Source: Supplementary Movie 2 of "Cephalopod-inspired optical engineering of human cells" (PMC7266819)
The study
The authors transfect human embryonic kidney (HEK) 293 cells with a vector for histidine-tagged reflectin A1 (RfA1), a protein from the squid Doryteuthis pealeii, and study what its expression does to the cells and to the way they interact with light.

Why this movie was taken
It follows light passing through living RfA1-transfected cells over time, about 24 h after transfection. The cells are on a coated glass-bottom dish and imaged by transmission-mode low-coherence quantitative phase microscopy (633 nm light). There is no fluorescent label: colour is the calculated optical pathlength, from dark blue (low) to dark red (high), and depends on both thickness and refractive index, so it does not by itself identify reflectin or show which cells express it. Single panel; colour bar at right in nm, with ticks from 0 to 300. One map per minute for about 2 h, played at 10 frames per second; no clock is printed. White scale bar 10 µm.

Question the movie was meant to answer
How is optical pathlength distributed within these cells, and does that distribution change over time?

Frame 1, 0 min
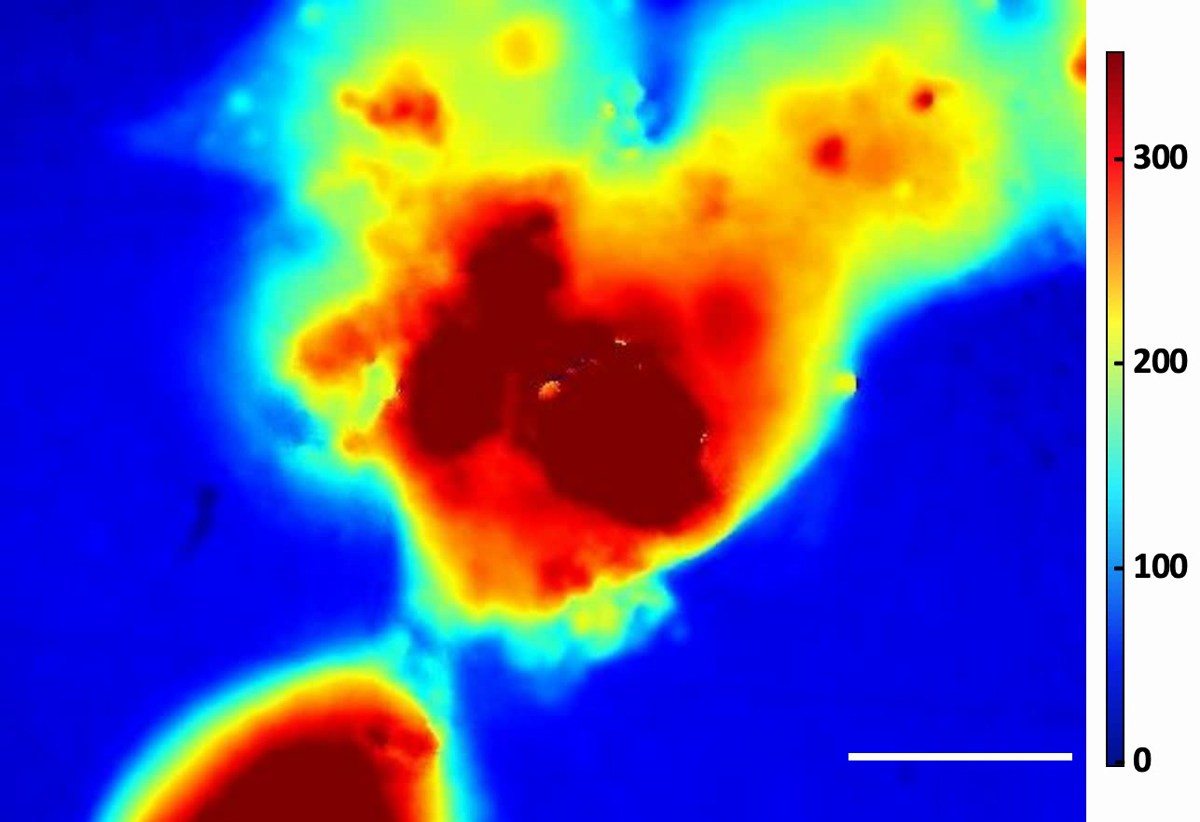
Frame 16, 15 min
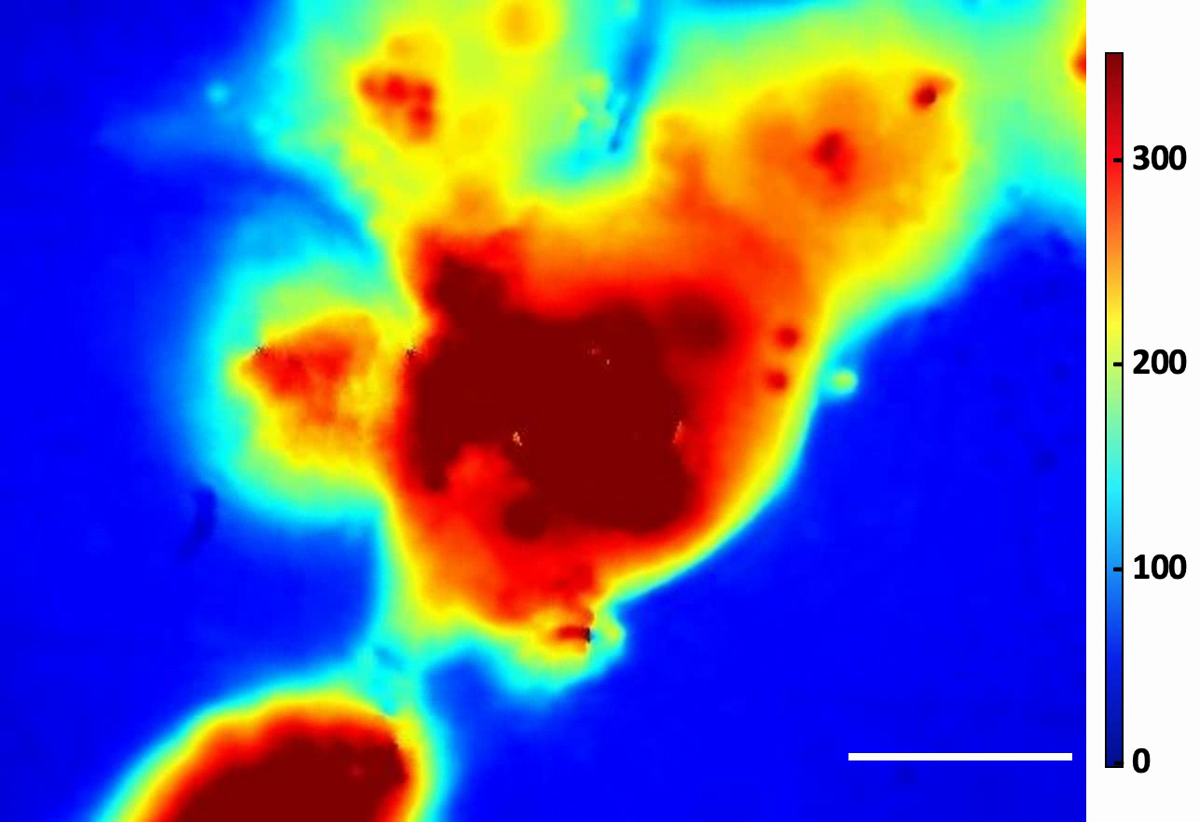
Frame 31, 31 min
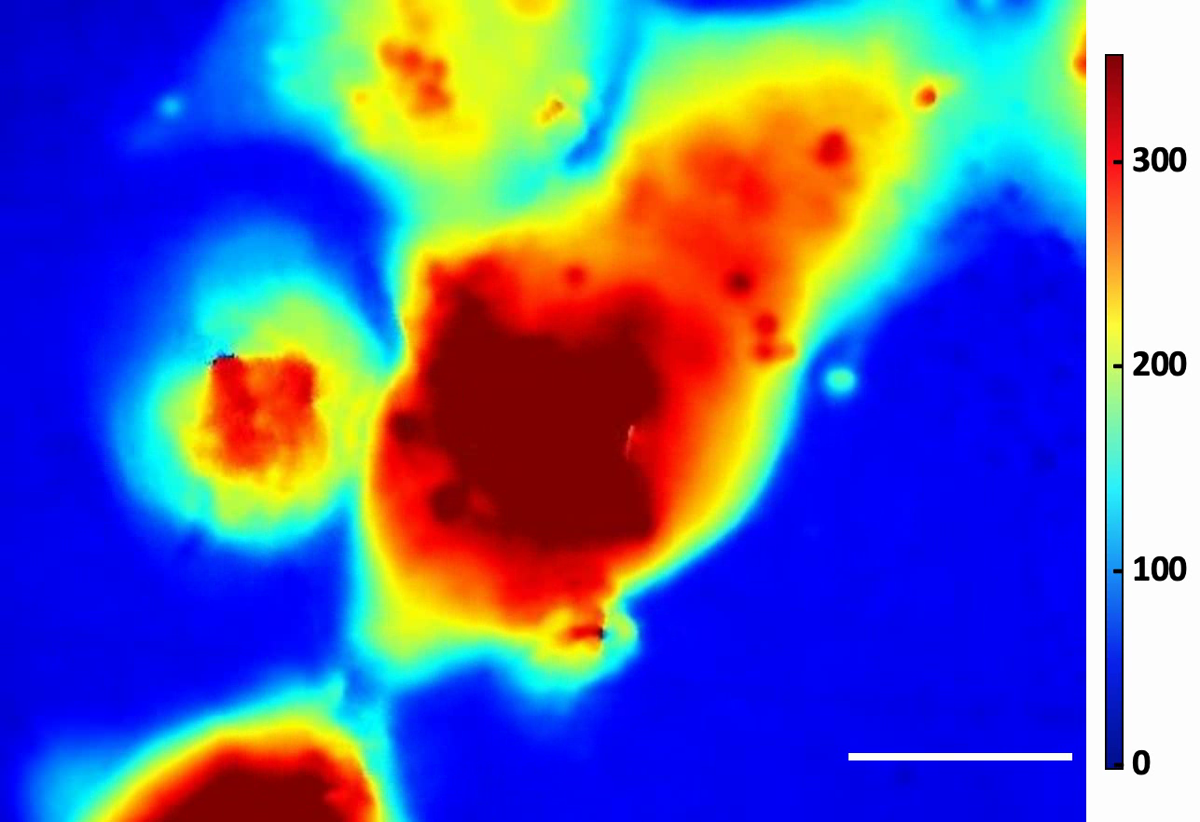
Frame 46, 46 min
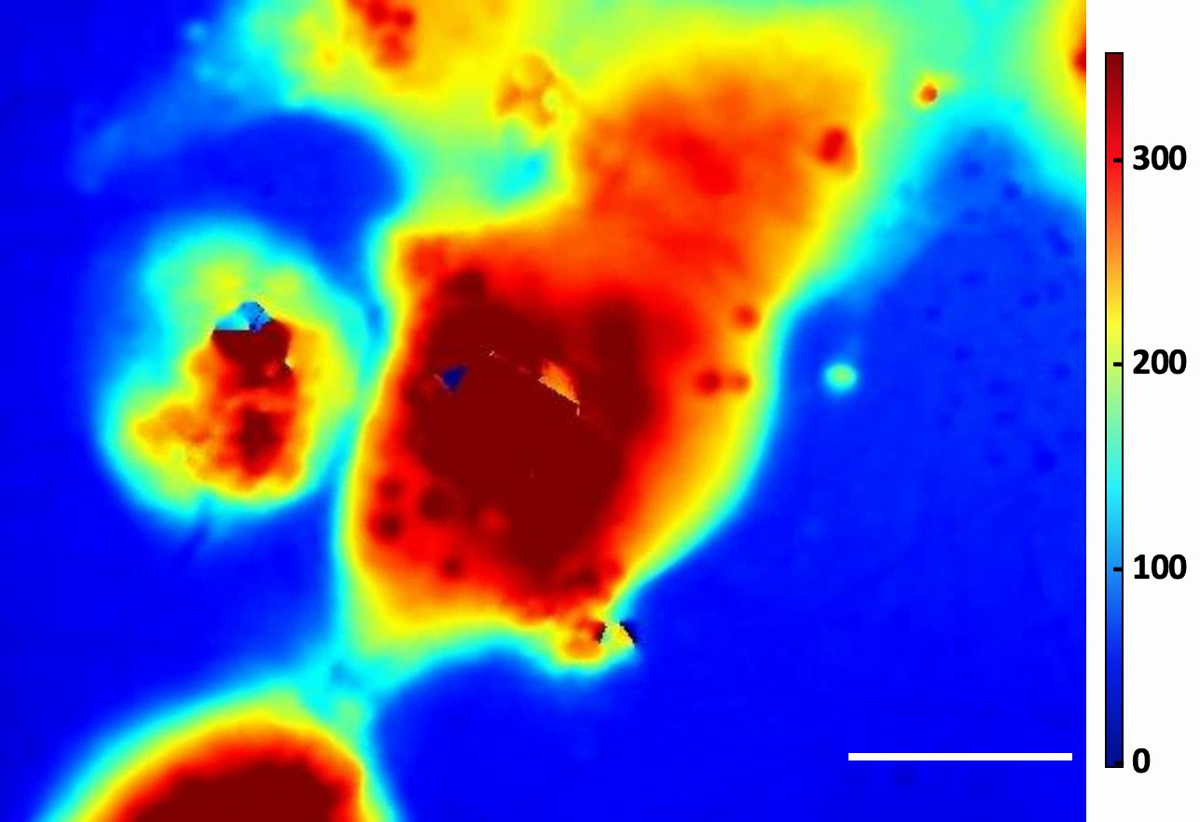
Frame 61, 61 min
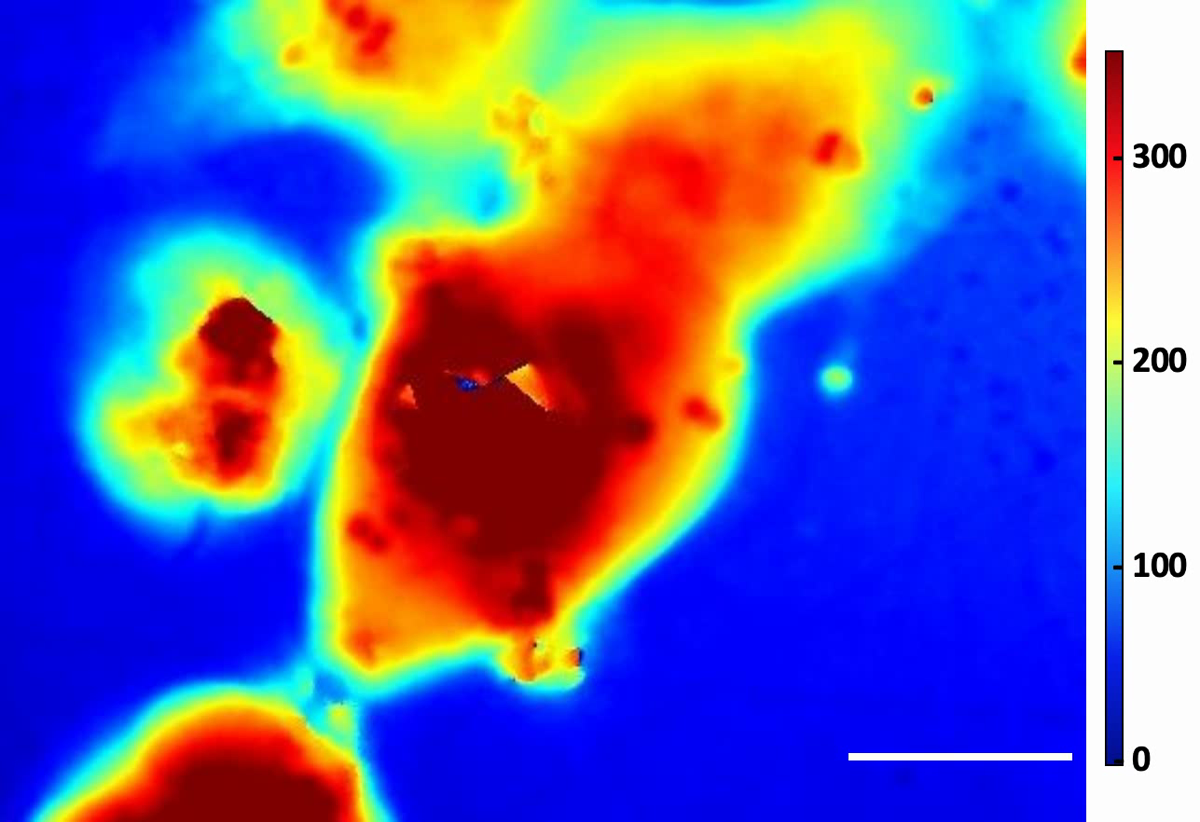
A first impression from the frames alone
Phase errors keep tracing one moving internal boundary, which may bound a single large dense body. Seen: the sharp-edged false patches do not appear at random. They follow the border of the rounded right-hand domain at 0-6 min, form an arc over the top of a rounded domain at 41-44 min, and then keep recurring at nearly the same place in the core to 120 min, moving with the cell. A patch reading about 250-300 nm persists there from about 54 min. Known: phase-unwrapping failures cluster at steep steps, and one phase cycle here is 633 nm. Inference: the core may hold one long-lived, sharply bounded body (a nucleus, a very large inclusion or a stack of dense domains). Some low-reading patches could be places where the true pathlength is about one wavelength higher than displayed. If so, the display hides the strongest optical feature in the cell.

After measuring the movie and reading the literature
Measurement errors mark a lumpy body inside cell
In the core of one cell, the jagged false patches of this light-delay movie fall mainly on one rounded, lumpy body that lasts two hours, which the companion phase movie also shows and which remains unidentified; the lumpy object next to the cell has the same errors.

This rests on one cell in one recording. The decisive tests, re-unwrapping the raw phase and labelling the nucleus and RfA1, cannot be run from the movies.

The jagged patches in the cell's core are errors of calculation, and they are not scattered at random. In Supplementary Movie 1, the same field processed differently, the cell contains a rounded body full of bright and dark lumps, next to a smoother disc with nucleolus-like spots. I outlined the body there, then overlaid Movie 2's errors. In 100 of 113 frames with errors, at least 90% of the core's error pixels lay on the body.

Several results narrow the claim. Over the whole field only 49% of error pixels lie on the body; 43% lie on the lumpy object at left. Agreement is weaker early, 16 of 23 frames, and the rest of the core has clear errors in 18 of 119 frames. An outline shifted upward still holds 77% (all). The errors locate the body but do not draw its outline.

Nor do they keep tracing one boundary. They sit near the rim in the first 25 frames, form an arc inside it at frames 41-44, and lie in the upper interior after frame 50. Two patches near 280 nm then persist in 66 of 66 frames and move with the body. Their straight edges have no counterpart in Movie 1.

High pathlength alone is a poor explanation: the equally saturated neighbour has 160-fold fewer errors per area, though planted errors there were detected. Steep fine structure fits better, but texture and errors come from the same phase data, so this is association.

One premise is contradicted by the paper. Its formula gives a 316 nm cycle, not 633 nm; 62 of 65 large uncapped steps fall at 295-325 nm. Whether the body is the cell's strongest optical feature cannot be told under the display cap.

Its identity is untested. A dying cell or fragment, engulfed or overlying, leads at 40%, largely by likeness to the left object, itself unidentified. A perinuclear RfA1 inclusion follows at 30%: RfA1 forms central spheres in HEK-293T (PMC9259870). The main nucleus is unlikely by appearance.

Fig. 3c displays the body and one error wedge, both unmarked; the text treats only 0.8-2 um spots. The scale bars conflict nearly twofold. What remains is a caution about reading core pathlengths in this movie, and an unexplained body worth labelling.

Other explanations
1. Perinuclear RfA1-rich inclusion or cluster (about 30%). For: TEM particle clusters beside nuclei; a central RfA1 sphere in HEK-293T. Against: bright as well as dark contents, unlike the uniform droplets; no label.
2. Large vacuole or autophagic/lysosomal compartment (about 18%). For: rim and mixed interior. Against: no direct evidence.
3. Nucleus, second nucleus or condensing chromosomes (about 12%). For: size. Against: separate nucleus-like disc, no division in 2 h; no dye.
4. Errors due to high pathlength alone (about 5%). Against: same-rule density is 58 times lower in the rest of the capped core and about 160 times lower in the neighbour. For: levels above the cap are unknown and may be highest in the body.
5. Random noise or a fixed dish flaw (under 2%). Against: late patches travel with the body, r = 0.97-0.99.
6. Real low-pathlength pockets contributing to the 280 nm patches (about 25%, compatible with the main reading). For: fixed place in 66 of 66 late frames. Against: straight edges leave no edge in Movie 1.

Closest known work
Nearest: PMC9259870 (opened). GFP-RfA1 in HEK-293T forms a bright central sphere in many cells, enriched at the microtubule organizing centre. Same protein, near-identical cell line, one central body. Differs: labelled confocal imaging, GFP tag, no pathlength. Left as new, only if our body is RfA1: its label-free 2 h persistence and lumpy interior.
PMC7266819 (opened; source): displays this body unmarked; reports perinuclear RfA1 particle clusters by TEM.
PMC9102690 (opened; entosis review): an inner cell in a vacuole deforms the host nucleus, can survive 12 h or longer, later becomes irregular with condensed chromatin. Similar form; no reflectin, and the passages read do not mention HEK.
PMC5712531 (opened; review): epithelial cells, kidney epithelium among those listed, can engulf dead cells. Makes engulfment plausible; not a test.
PMC7552432 (opened): residues are an established obstacle to unwrapping phase images of cells. Covers the artefact class, not this body.

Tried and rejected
Withdrawn: zero error density outside the body, caused by eroding only the control masks; the same-rule test finds some. Withdrawn: almost all patches fall in this body; that holds only within the main cell's core, and field-wide it is 49%. Automatic centring on texture failed, so outlines are hand-drawn. The first edge detector missed fully dark-blue patches; the field-wide recount in a check has no such smoothing mask. True body pathlength and absolute size could not be recovered (cap; conflicting bars). Searches found no matching quantitative-phase study of cell-in-cell bodies or large inclusions; an absence in 10 searches is weak evidence.

